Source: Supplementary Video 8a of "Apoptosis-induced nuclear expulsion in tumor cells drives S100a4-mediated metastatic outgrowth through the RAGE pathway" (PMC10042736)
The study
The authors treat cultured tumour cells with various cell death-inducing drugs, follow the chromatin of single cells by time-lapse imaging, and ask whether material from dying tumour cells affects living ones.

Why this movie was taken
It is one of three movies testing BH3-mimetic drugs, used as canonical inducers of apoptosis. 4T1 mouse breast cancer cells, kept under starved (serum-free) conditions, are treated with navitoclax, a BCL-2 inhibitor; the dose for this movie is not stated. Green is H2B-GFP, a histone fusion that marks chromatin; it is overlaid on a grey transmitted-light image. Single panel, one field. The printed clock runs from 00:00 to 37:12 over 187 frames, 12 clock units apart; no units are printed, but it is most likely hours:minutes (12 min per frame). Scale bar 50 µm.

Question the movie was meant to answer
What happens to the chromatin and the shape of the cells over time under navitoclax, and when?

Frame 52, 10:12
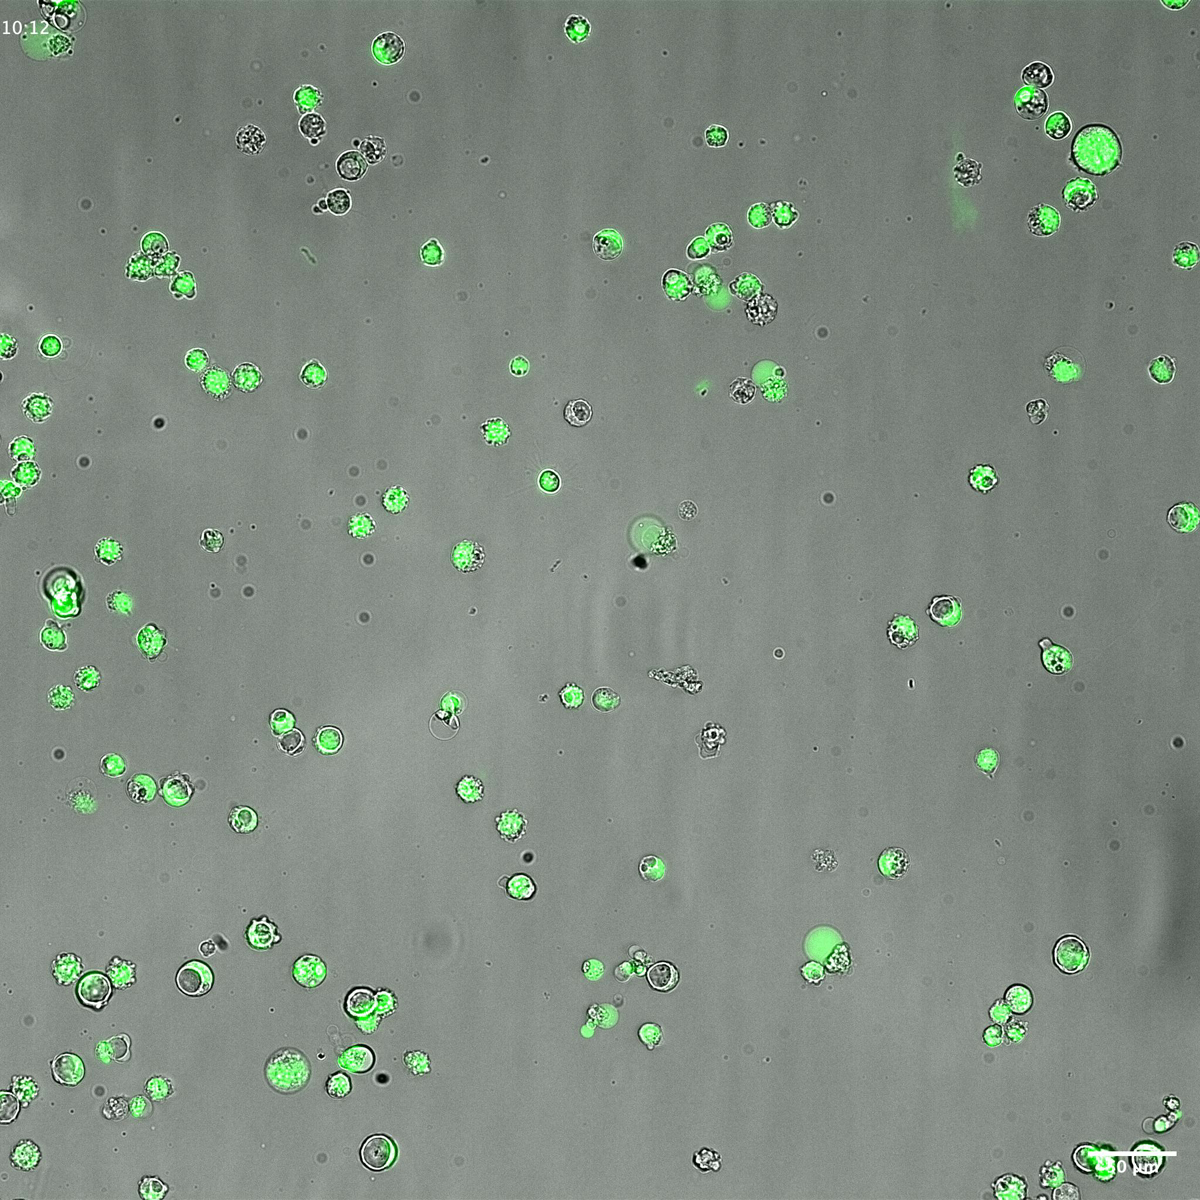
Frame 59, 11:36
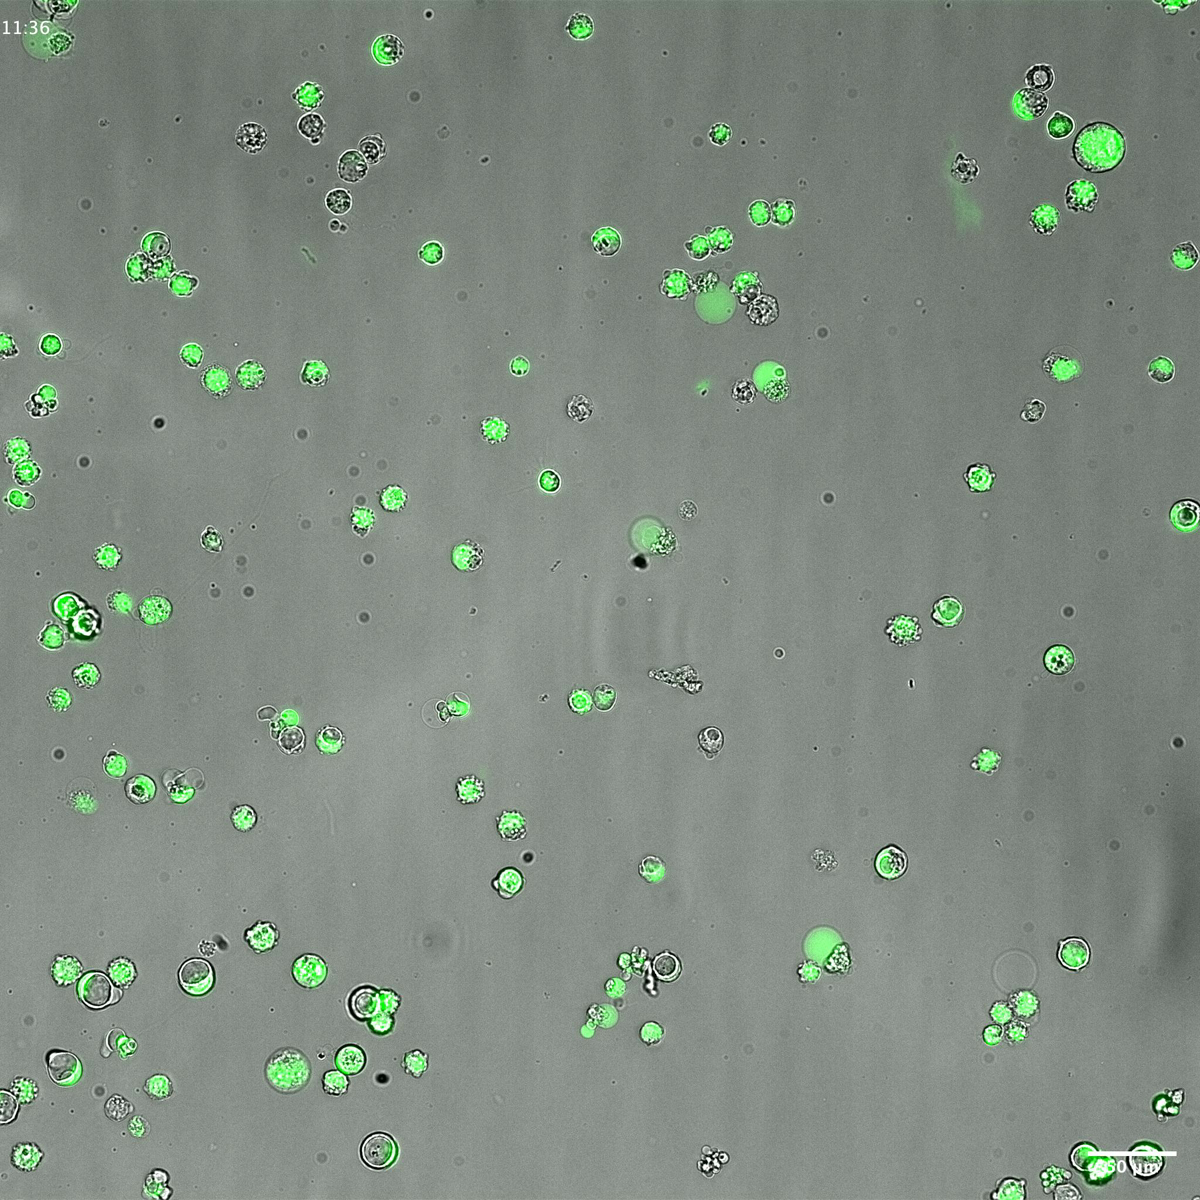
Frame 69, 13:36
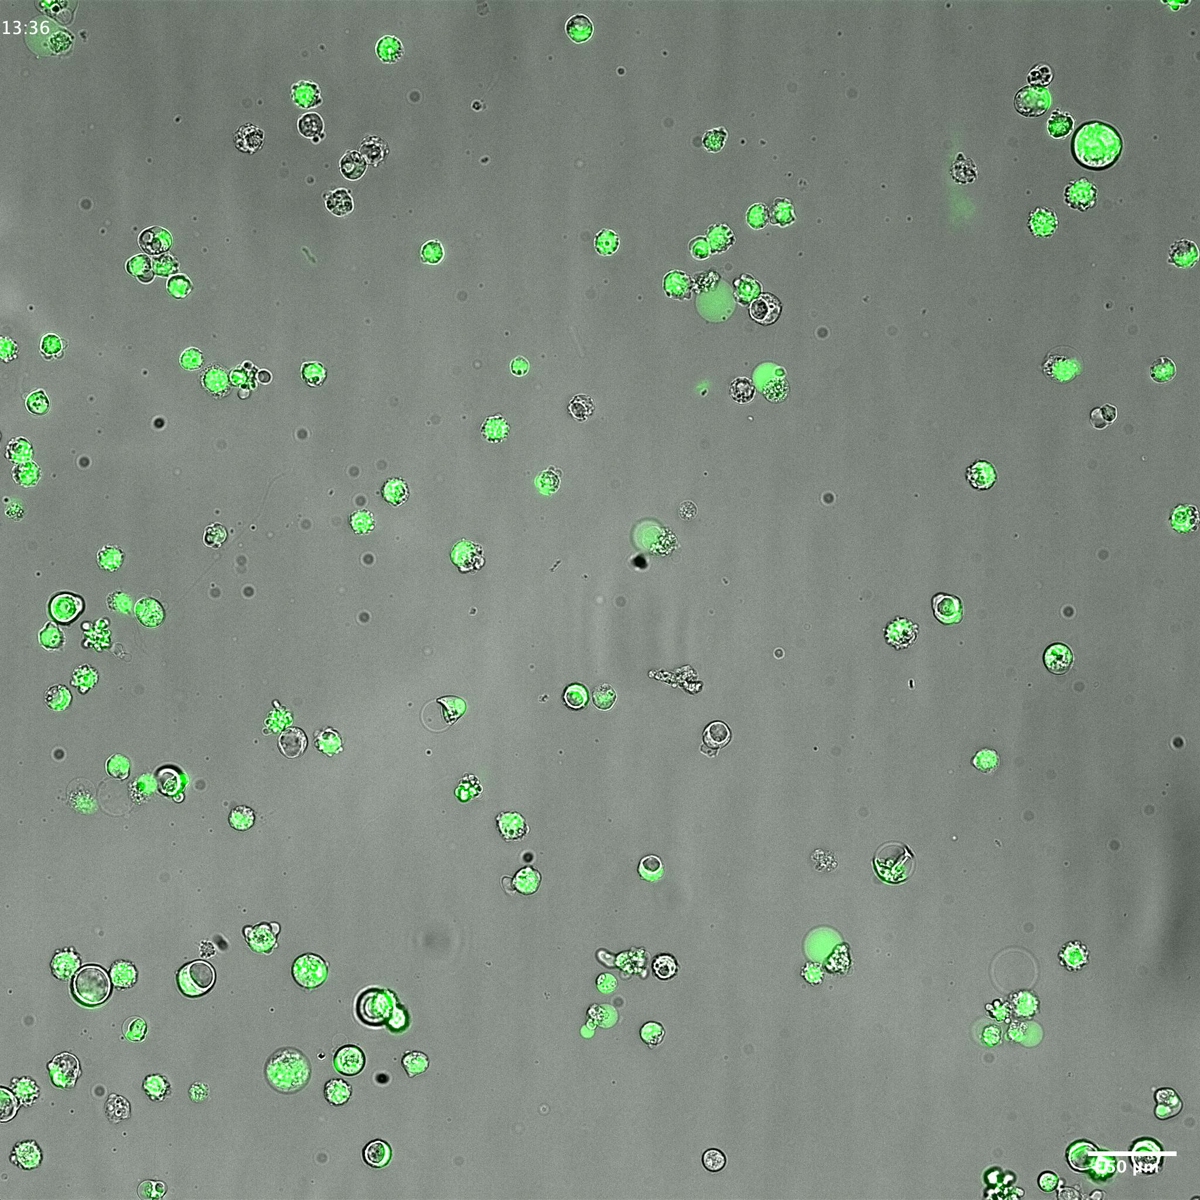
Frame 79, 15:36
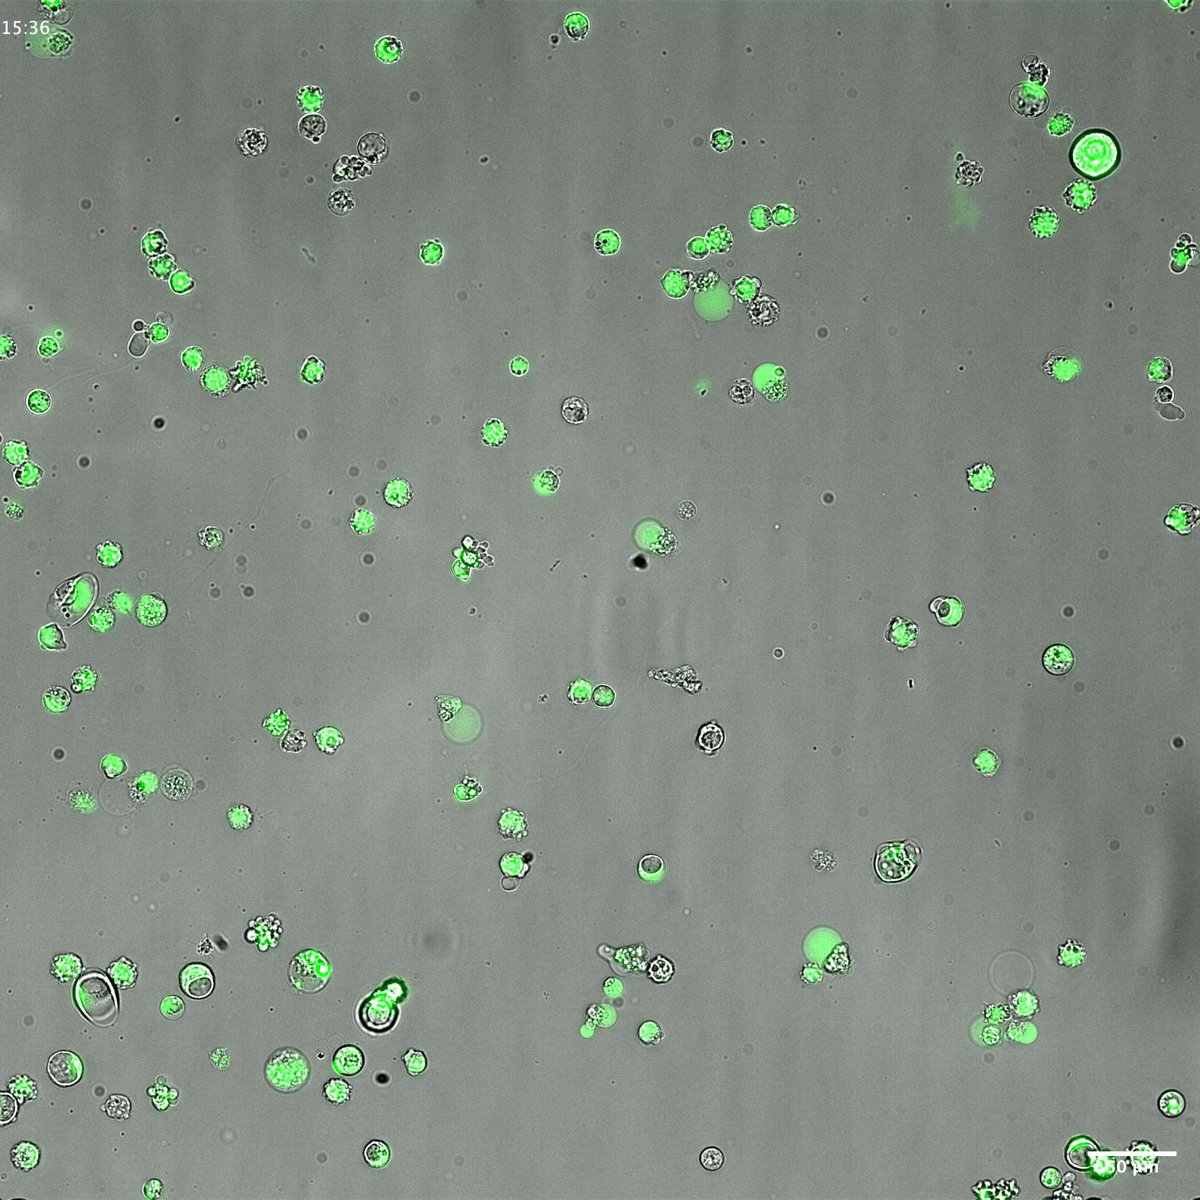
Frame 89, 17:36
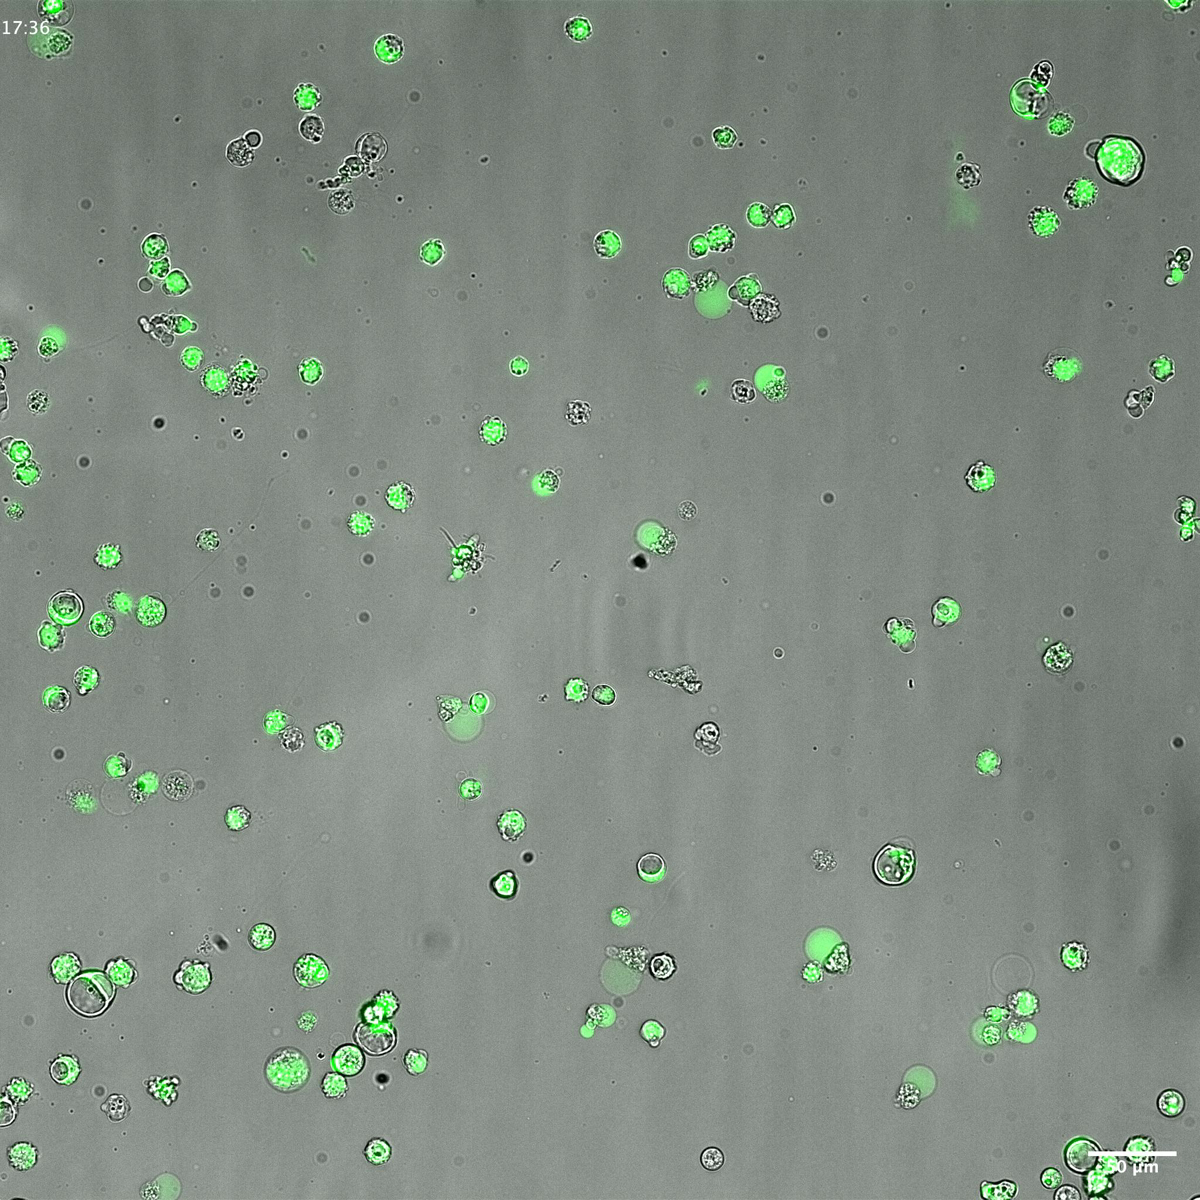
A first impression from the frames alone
Chromatin label bursts out as a new, evenly filled body instead of filling the existing clear bleb. Seen: in the central cell a clear balloon stays empty until 09:24. A larger halo then swells and is evenly H2B-GFP-filled by 09:48, with the old balloon outline still visible inside. In the lower-right cell the empty balloon is lost by 29:48, and several filled balloons appear at once at 31:00. The body becomes dim and grainy within one or a few 12-min frames. Established: active nuclear expulsion through Padi4 is reported for apoptotic tumour cells (PMC12317086). Inference: chromatin decondenses and expands under its own pressure, tearing the nuclear envelope and perhaps the plasma membrane, instead of histone seeping into a ready-made bleb. Whether the balloon surface is membrane or only the edge of a chromatin gel is open, and decides whether this is true extracellular release.

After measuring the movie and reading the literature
Some death balloons appear before histone fills them
In drug-treated dying mouse breast cancer cells, a smooth balloon containing the nuclear histone label appears late in death, and in a minority of the cases examined (4 of 15 measured) the balloon is visible while still nearly empty and fills afterwards.

What is missing comes first: no membrane, lamin or DNA dye was imaged, frames are 12 minutes apart, and no matched wild-type control for the knockout movie was opened. The mechanism is therefore untested.

Navitoclax-treated 4T1 cells bleb, then lose their dense nuclear H2B-GFP into a smooth round body. The first reader noted that this body is not simply the clear bleb already present. That holds in two of the four cells named. In the central cell the old balloon stays empty to frame 47, and a larger halo appears outside it at 48-49. In the lower-right cell the clear balloon is shed before several filled ones appear. In the lower-left cell a filled balloon replaces the clear one on the same side, together with a new one.

Did chromatin make the body, or enter a balloon made otherwise? I measured 15 balloons. In four, a transmitted-light outline is visible while green is still low, and green at least doubles within two frames (frames 60, 80, 85, 101). A fifth doubling, frame 36, is discounted because its edge crossed the measuring disc. Three rise moderately, four barely change, two fall and one drains. The falls, and the later dilution of the frame-101 balloon as it grows, suit expanding chromatin. In the venetoclax and S63845 movies, 5 of 22 candidate rows show a clear balloon one frame before green.

My preferred reading, at about 60%, is late surface ballooning as in secondary necrosis, flooded by histone from an opened nucleus. Ballooning after caspase-3 cleavage of gasdermin E is established, and the paper's blots show that cleavage with raptinal; its role here is inference. Chromatin swelling, known from neutrophils, remains a serious rival, at least for opening the nucleus. Padi4-knockout cells show clear balloons beside compact nuclei, but they were not counted, at least one smooth filled body occurs there too, the movie is captioned inconsistently (Raptinal or A23187), and ordinary clear blebs also occur in wild type. This is supportive at most.

In four cells with several filled balloons, smaller ones emptied while another grew or remained (for example three, two, one over frames 36-38); in four others they coexisted. The bodies are not dim and grainy soon after release: 13 of 15 remained labelled after three hours, though the search favoured persistent bodies.

The paper reports the expulsion, its rapid expansion, and its Padi4, caspase and calcium dependence. I found no account of balloon order. What may be new is limited to the empty-then-filled order in a subset, and drainage between balloons. Faster imaging with membrane, lamin and impermeant DNA markers, in wild-type and Padi4-knockout cells under one drug, would decide.

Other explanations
1. Chromatin swelling makes the body (first reader), about 25%. For: known in neutrophils; Padi4-dependent area expansion; most balloons are already labelled in the first frame; 2 of 15 fall in brightness, and frame 101 dilutes as it grows. Against: 4 of 15 measured balloons are nearly empty first. It may still open the nucleus and drive filling.
2. Histone fills only the pre-existing bleb, about 10%. For: lower-left same-side replacement; frame 145 clear bleb, filled at 146 in the same place. Against: central cell's larger halo and lower-right cell's new sites.
3. Free H2B-GFP without DNA, a variant of the best explanation, undecided. Smooth, fast-draining signal fits; fixed-cell staining in the paper shows extracellular dsDNA and CitH3, not in these balloons.
4. Focus or drift, under 5%: bodies stay attached and the dense nuclear label is lost at the same time.

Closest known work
Nearest for the event: PMC10042736 (source, passages and five figures opened): same expulsion; balloon order not found. Nearest for mechanism: PMC5216131 (opened, passages): caspase-3-cleaved DFNA5/gasdermin E turns blebbing into ballooning secondary necrosis; histone filling not seen in passages. PMC6138659 (opened, passages): chromatin swelling fills the neutrophil and ruptures envelope and plasma membrane; differs in that 4 of 15 balloons here are nearly empty first. PMC12317086 (opened, passages): same group, proteomics, no balloon mechanics in passages. PMC8720079, PMC4649531 (abstracts only): gasdermin E permeabilisation; caspase-dependent nucleosome release. Left as possibly new: only the empty-then-filled order in a subset, and drainage between filled balloons.

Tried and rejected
Event search without texture filter was swamped by drifting cells (213 hits; a check: 69). Restricted to smooth persistent bodies it gave 19 candidates in main, 18 in venetoclax, 36 in S63845, not all genuine and biased to persistence; no rates claimed. Summed-GFP conservation rejected because of clipping. Automatic circle fits are noisy, and fixed discs can catch a moving edge (frames 18, 36). Cell at frames 70-72 first confused with its neighbour, corrected. Movies 7a and 7c fluorescence-only. Dropped: Padi4-independent balloon as a finding, since knockout balloons were not counted and no matched wild-type movie was opened.

